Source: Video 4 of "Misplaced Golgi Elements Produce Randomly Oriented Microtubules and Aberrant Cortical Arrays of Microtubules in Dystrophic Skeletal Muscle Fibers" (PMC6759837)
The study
The authors compare microtubules and Golgi elements (small Golgi stacks) in the cortex, the thin layer under the surface membrane, of muscle fibers from wild-type mice and from mdx mice, which lack dystrophin and model Duchenne muscular dystrophy. They use live imaging, drug-washout experiments and staining of fixed fibers.

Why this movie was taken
It is one of five GFP-tubulin recordings (two wild-type, three mdx) made to compare microtubules in living fibers. It shows part of a single mdx fiber, isolated from the flexor digitorum brevis (a foot muscle) after electroporation of the plasmid. Green is GFP-tubulin, which labels microtubules. Single-panel confocal view at 37°C; the fiber's long axis is parallel to the long side of the image. 93 frames per minute (about 0.65 s per frame), 187 frames, about 2 min. No clock or scale bar is printed.

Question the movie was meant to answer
How are microtubules arranged in a living mdx fiber, and how do they and the sites they grow from behave over time?

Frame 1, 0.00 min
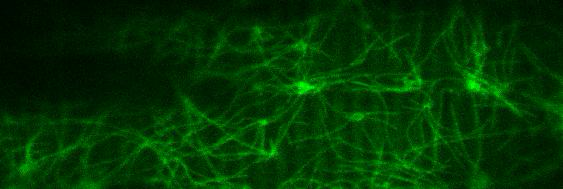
Beneath the surface membrane of this multinucleated muscle fiber, microtubules form a cortical lattice that serves in transport, organelle positioning and mechanical signalling. Muscle fibers lack a single dominant centrosome. Work in other fibers shows microtubules nucleating at nuclear envelopes and at small Golgi elements scattered through the cortex, then growing and shrinking from their plus ends. In wild-type fibers they form a fairly orthogonal grid of longitudinal and transverse tracks, and dystrophin, which binds microtubules and lies under the membrane, is thought to help guide them. This mdx fiber lacks dystrophin, so the recording tests how the lattice is arranged without it, and whether the growth sites stay put while their microtubules turn over.

At the start, the network is already disordered: GFP-tubulin marks curved, crossing microtubules at many angles, although some still run along or across the fiber. Several tubulin-rich foci have microtubules fanning out from them, and thick strands, probably bundles, run between some of the largest. In the close-up, a small focus sends out an aster-like spray beside a larger, brighter one. These are probably nucleation sites on Golgi elements, but no Golgi marker is present, and crossings or bundle ends could look similar. One still frame cannot show growth; the sparse area may simply lie outside the focal plane.

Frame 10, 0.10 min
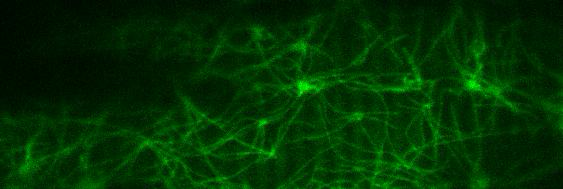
Over these six seconds the fiber keeps its larger microtubule architecture while single microtubules lengthen within it. The large tubulin-rich foci, their smaller neighbours and the thick strands linking them hold their positions. They are therefore not drifting freely, which fits sites anchored in the cortex, though six seconds is too short to establish long-term stability.

The finer microtubules change more. From the strand that joins the brightest focus to the lower junction, an arched microtubule extends along its own curve and becomes about a third longer. Beside the focus at the far end of the central thick strand, a short straight microtubule also extends outward. In both the free end advances while the base stays in place, as expected for plus-end growth. The strand from the brightest focus to the lower junction does not thin; it gains tubulin relative to the rest of the fiber, so microtubules are probably being added to it.

In cultured mouse muscle fibers, growing ends move at about 19 micrometres per minute (PMC8500715), or roughly two micrometres in this time, so little remodelling is expected. The disordered layout persists.

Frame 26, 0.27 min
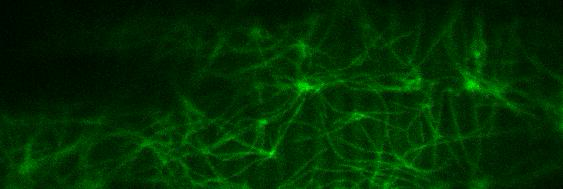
The fiber keeps its foci in place for another ten seconds while the microtubules attached to them grow and shrink, so the sites look more stable than the individual polymers. The brightest focus, its lower neighbours and the focus farther along the fiber all hold position.

The arched microtubule that was lengthening from the strand below the brightest focus keeps extending and reaches a crossing of thin microtubules by about 0.27 min. Beside the focus at the far end of the central thick strand, the short microtubule that had been growing goes on until about 0.18 min, then shrinks back most of the way by the end. Growth followed abruptly by shrinkage at one end is the signature of dynamic instability, and neighbouring microtubules in the same plane stay sharp, so defocus does not explain it.

In the close-up, the small aster keeps its center and its strong link to the junction below, but several fine rays shift or fade. The long, oblique microtubule track below the aster persists, perhaps because it is bundled or stabilized. Persistent foci with changing rays fit anchored sites, but no new microtubule is yet seen emerging from one.

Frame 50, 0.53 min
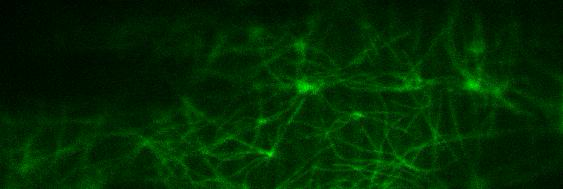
The fiber keeps its main foci in place for another 16 seconds, but one small organizing center comes undone. The small aster in the close-up loses its bright core between about 0.30 and 0.50 min, leaving diffuse crossing microtubules, while the rest of the lattice stays almost as sharp as before. Not every focus is equally lasting; this one was perhaps a crossing, or an element that lost its anchored ends or left the focal plane.

Nearby, a crossing of thin microtubules tightens into a small star from about 0.40 min and is still brightening at the end. It gathers the tip of the arched microtubule that grew into it and the end of a second microtubule, which shrinks back to it from the other side by about 0.40 min and then starts to regrow. Because it formed where microtubules already crossed, the star is probably a meeting of ends rather than a new nucleation site.

The strand from the brightest focus to the lower junction thickens: its tubulin signal has risen by about a third since the start although the fiber as a whole has dimmed by about a fifth. Microtubules were therefore probably added to that bundle.

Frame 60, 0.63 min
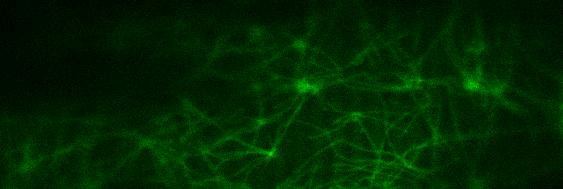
The fiber is dismantling one of its thin microtubule junctions while its larger foci stay put, which strengthens the distinction between short-lived crossings and lasting sites. The small star beside the neighbouring focus is at its brightest at about 0.57 min, then loses its compact center within about three seconds. Right afterwards the arched microtubule that had grown into it begins to shrink away, its tip leaving the crossing by the end. The star was therefore probably a meeting of microtubule ends that came apart when the ends moved on.

Below the neighbouring focus, a microtubule rises out of the dense lattice and at first stops short of the focus. Between about 0.53 and 0.59 min the gap closes and a continuous line joins the two. Growth of its upper end toward the focus could do this, though lateral movement or a short microtubule coming down from the focus would look similar.

The brightest focus keeps its strong connection to the lower junction, whose fan of microtubules also persists, consistent with bundled polymers between sites that hold their places.

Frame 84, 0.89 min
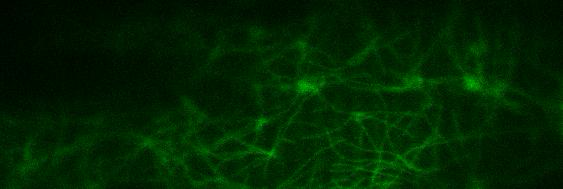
The fiber is now remodelling even one of its longer-lived links, while single microtubules around it visibly grow and shrink. The strong connection from the brightest focus to the lower junction loses about a quarter of its tubulin between 0.63 and 0.76 min, more than the fiber dims overall, and stays weaker. Some microtubules in the bundle probably shortened or splayed apart, so the connection lasts but its polymer content does not.

The arched microtubule leaving that link shrinks back by about half its length in some six seconds, two to three times faster than it grew, then begins to grow again along the same path. Another microtubule, running from the neighbouring focus through the former star, extends toward the lower junction. Below the neighbouring focus, a thin branch grows down into the lattice from a bend beside the focus. Slow growth, fast shrinkage and rescue on separate microtubules at different times cannot come from a focal shift, and they show dynamic instability directly.

Farther along, the transverse microtubule between the two far foci loses its end nearest them. Turnover of microtubules between persistent sites still fits anchored organizing sites.

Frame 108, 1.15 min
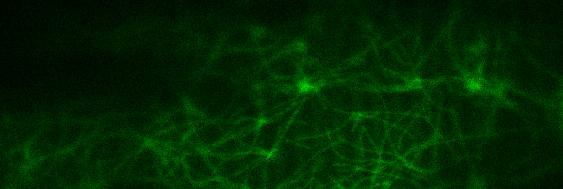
The fiber now sends a new microtubule out from one of its lasting sites. From the small focus over the dense lattice, a short ray appears at about 0.94 min and lengthens downward with a free, advancing tip, pausing briefly near 1.10 min, while its base stays at the focus. It is still growing at the end. This is what outgrowth from an anchored nucleation site should look like, although regrowth of an older, very short microtubule held there would look the same. A second microtubule grows at the same time from the link beside the lower junction, extending away from it.

The fiber keeps its main foci in place, now for over a minute in total. The connection to the lower junction recovers gradually from about 0.94 min and by the end holds as much tubulin as before it thinned, so microtubules probably regrew along it or slid back together. The fiber as a whole also brightens slightly, which fits a small improvement in focus rather than bleaching alone.

Meanwhile, the thick oblique strand on the other side of the brightest focus fades, probably as a bundle loosens, shortens or leaves the focal plane, and the link to the small focus above becomes easier to trace. Opposite changes around one focus argue against a purely optical cause.

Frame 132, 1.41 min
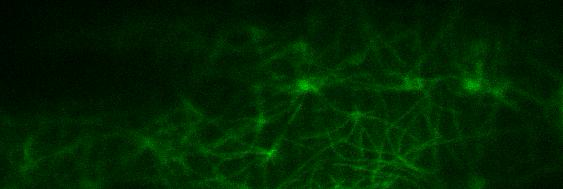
The fiber extends the new microtubule from the small focus over the dense lattice until, by about 1.28 min, its tip reaches the crossing microtubules below. The ray then stays as a continuous track between the focus and the lattice. Its steady advance from a fixed base is the clearest sign in this recording that a lasting focus gives rise to growing microtubules, although without a Golgi marker the site itself cannot be identified.

The fiber also rearranges the array beneath the focus at the far end of the central thick strand, while that focus and its bright neighbour hold position. At first, curved microtubules loop through this region. By about 1.24 to 1.28 min, a short strand runs down from the focus and splits into straighter, diverging rays close to where the small aster used to be. No advancing tips are resolved there, so existing microtubules may have straightened, slid together or entered the focal plane.

The link from the brightest focus to the lower junction thins again after its recovery, losing over a quarter of its content relative to the whole fiber. Lasting foci with changing arrays still fit anchored organizing sites.

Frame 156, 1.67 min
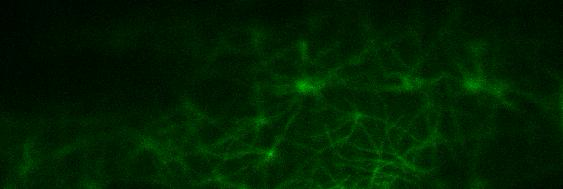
The fiber's microtubules switch between shrinkage and growth around the small focus over the dense lattice while that focus stays put. The thin branch that had grown down beside it collapses almost completely by about 1.50 min, far faster than it formed. The microtubule running from this focus toward the lower junction shrinks by over half of its stretch beyond the old star site between about 1.49 and 1.62 min, then stops and grows back partway. Meanwhile a second short ray extends from the focus on its opposite side, from about 1.43 min. Shrinkage, rescue and renewed outgrowth within a few micrometres of each other are dynamic instability around one lasting site.

The fan beneath the focus at the far end of the central thick strand becomes fainter after about 1.45 min, mainly where its stem meets that focus, but the point where its rays diverge remains and is more distinct by about 1.60 min. The whole fiber dims and loses fine contrast over this interval, so the fading is not evidence that the fan came apart.

Above the brightest focus, an oblique strand fades and a short transverse one remains, clearest at the end.

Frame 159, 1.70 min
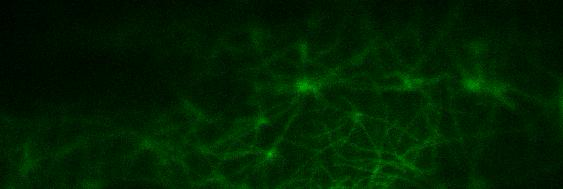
The fiber shows almost no net remodelling over these two seconds, as expected when growing microtubules in other cells typically add well under a micrometre in that time. The brightest focus, the lower junction and the small focus over the dense lattice all hold position, and the link between the first two persists.

The clearest change is at the base of the brightest focus, where its short side arm bends from running along the fiber toward the small focus over the lattice between 1.68 and 1.70 min. Microtubules leaving the focus there probably pivoted or swapped prominence, since a bend this quick needs no new polymer. The curved microtubule descending from the small focus stays traceable to 1.69 min, then its upper stretch fades in the last frame while its lower part remains. Detachment or a slight defocus could explain that, but a single frame is too little to call it depolymerization.

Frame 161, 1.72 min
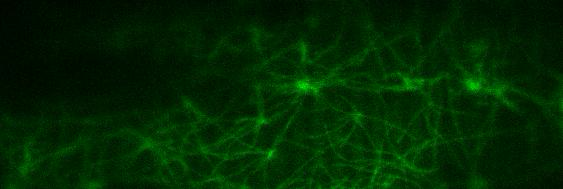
The fiber has almost certainly not built new microtubules here; its existing cortical lattice has come back into sharp focus. Within about 1.3 seconds, fine microtubules become clearer all along the fiber at once and at full length, with many in place by 1.71 min, and the whole field brightens by about a fifth. That is far too fast and too widespread for plus-end growth, so a focal adjustment or slight fiber movement is the likely cause.

The sharper lattice shows how the sites are organized: the brightest focus sends rays in many directions, and the smaller foci keep their own arrays, all in their previous positions. Lasting foci are therefore still supported.

The microtubule descending from the small focus is again traceable near its base, so its fading was defocus rather than detachment. The diverging rays beneath the far focus of the central strand and a long, gently curved microtubule toward the fiber's end are also plainer, so both persisted through the dim period. Sudden recovery of this kind shows that slow dimming earlier was partly loss of focus, whereas a single tip that advances or retreats beside unchanged neighbours is not.

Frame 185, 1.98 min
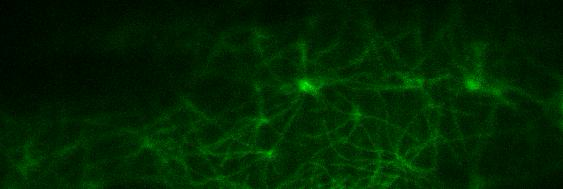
The fiber ends the recording with its main foci where they began about two minutes earlier, while microtubules around them are still being redistributed. In the dense lattice, a curved microtubule advances tip-first toward an oblique bundle and joins it by about 1.81 min. Its joined end then bends into line with the bundle and the meeting point sharpens and brightens to the end. A growing end captured by a bundle therefore explains this convergence better than a new nucleation site.

The link from the brightest focus to the lower junction is a distinct strand until about 1.81 min, then thins to a faint line, losing about a quarter of its content relative to the whole fiber. Its microtubules probably shortened or splayed, though this link has thinned and recovered before. The brightest focus gains tubulin signal while the fiber as a whole dims slightly, so uniform bleaching cannot explain everything.

Overall, this mdx fiber shows a disordered lattice of microtubules that grow and shrink around stationary foci, with rays extending from at least one of them. That fits anchored Golgi-associated nucleation sites, but the movie shows no Golgi elements and cannot prove nucleation.

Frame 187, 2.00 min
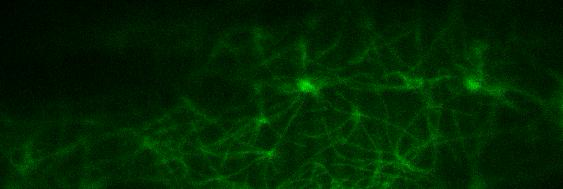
The fiber shows no clear net remodelling in this last 1.3 seconds, too short for plus-end growth to add much more than a fraction of a micrometre at rates typical of other cells. The brightest focus, the lower junction and the smaller foci all hold position. The thin link between the first two is still a continuous straight line, so at least a few microtubules, or one, still span it after its earlier thinning.

In the dense lattice, the convergence persists but looks less like a point with rays than a short oblique bundle whose microtubules splay at one end and curve away at the other. That favours bundling over a new nucleation site. At the far end of the central thick strand, an arched microtubule becomes easier to trace. It is too long to have grown this quickly, so it probably bent or came into focus.

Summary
Muscle fibers build their cortical microtubule lattice without a dominant centrosome. Work in other fibers shows microtubules nucleating at nuclear envelopes and small Golgi elements, then turning over from their plus ends. Dystrophin is thought to help guide the grid, and this mdx fiber lacks it. From 0.00 min, GFP-tubulin marks curved microtubules crossing at many angles, with several foci radiating fine rays and joined by thicker strands. The main foci hold position for two minutes, though a small aster loses its core between 0.30 and 0.50 min. Single microtubules grow, shrink and regrow: an arched one extends until 0.27 min and falls back by about half after 0.63 min. From the small focus over the dense lattice, a new ray grows out from 0.94 to 1.28 min. The link from the brightest focus to the lower junction thickens until 0.53 min, thins by 0.76 min, recovers by 1.15 min, and thins again by 1.54 and 1.98 min. Sudden sharpening at 1.71–1.72 min shows that defocus, alongside probable bleaching, caused part of the dimming.

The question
The movie answers largely. Arrangement is clear at 0.00 and 0.53 min: the lattice is disordered, with curved and oblique microtubules, some longitudinal and transverse ones, and arrays centered on foci. Comparing 0.00, 0.53, 1.15, 1.70 and 2.00 min, the brightest focus, its neighbours and the focus farther along the fiber stay in place. Their microtubules show dynamic instability, with shrinkage two to three times faster than growth on those that can be followed. One stationary focus sends out an advancing tip at 0.94–1.28 min and another ray from 1.43 min, which fits an anchored nucleation site, though regrowth of a short anchored microtubule is not excluded. Without a Golgi marker the foci cannot be identified. This recording alone cannot attribute the disorder to missing dystrophin.

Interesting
First, the link between the brightest focus and the lower junction persists while its content rises and falls repeatedly. Neighbouring sites may share a preferred track, with new microtubules following old ones. Confidence is moderate for persistence, low for mechanism. EB3 comets imaged in fast z-stacks would show whether growth repeatedly uses it and from which end.

Second, bright convergences can form where growing ends meet other microtubules: the star that builds until 0.57 min and is gone by 0.61 min, and the bundle joined by a curved microtubule at about 1.81 min. Not every bright point need be a nucleation site. Confidence is fairly high for the sequence, moderate for the interpretation. Co-imaging a Golgi marker and EB3 would separate these.

Third, one small focus sends out rays on different sides at different times, while the aster near the far focus loses its core. Sites may differ in how firmly they hold or how often they launch microtubules. Confidence is low, because focus varies and few events are seen. Counting EB3 comets per Golgi element, in wild-type and mdx fibers, would test this.

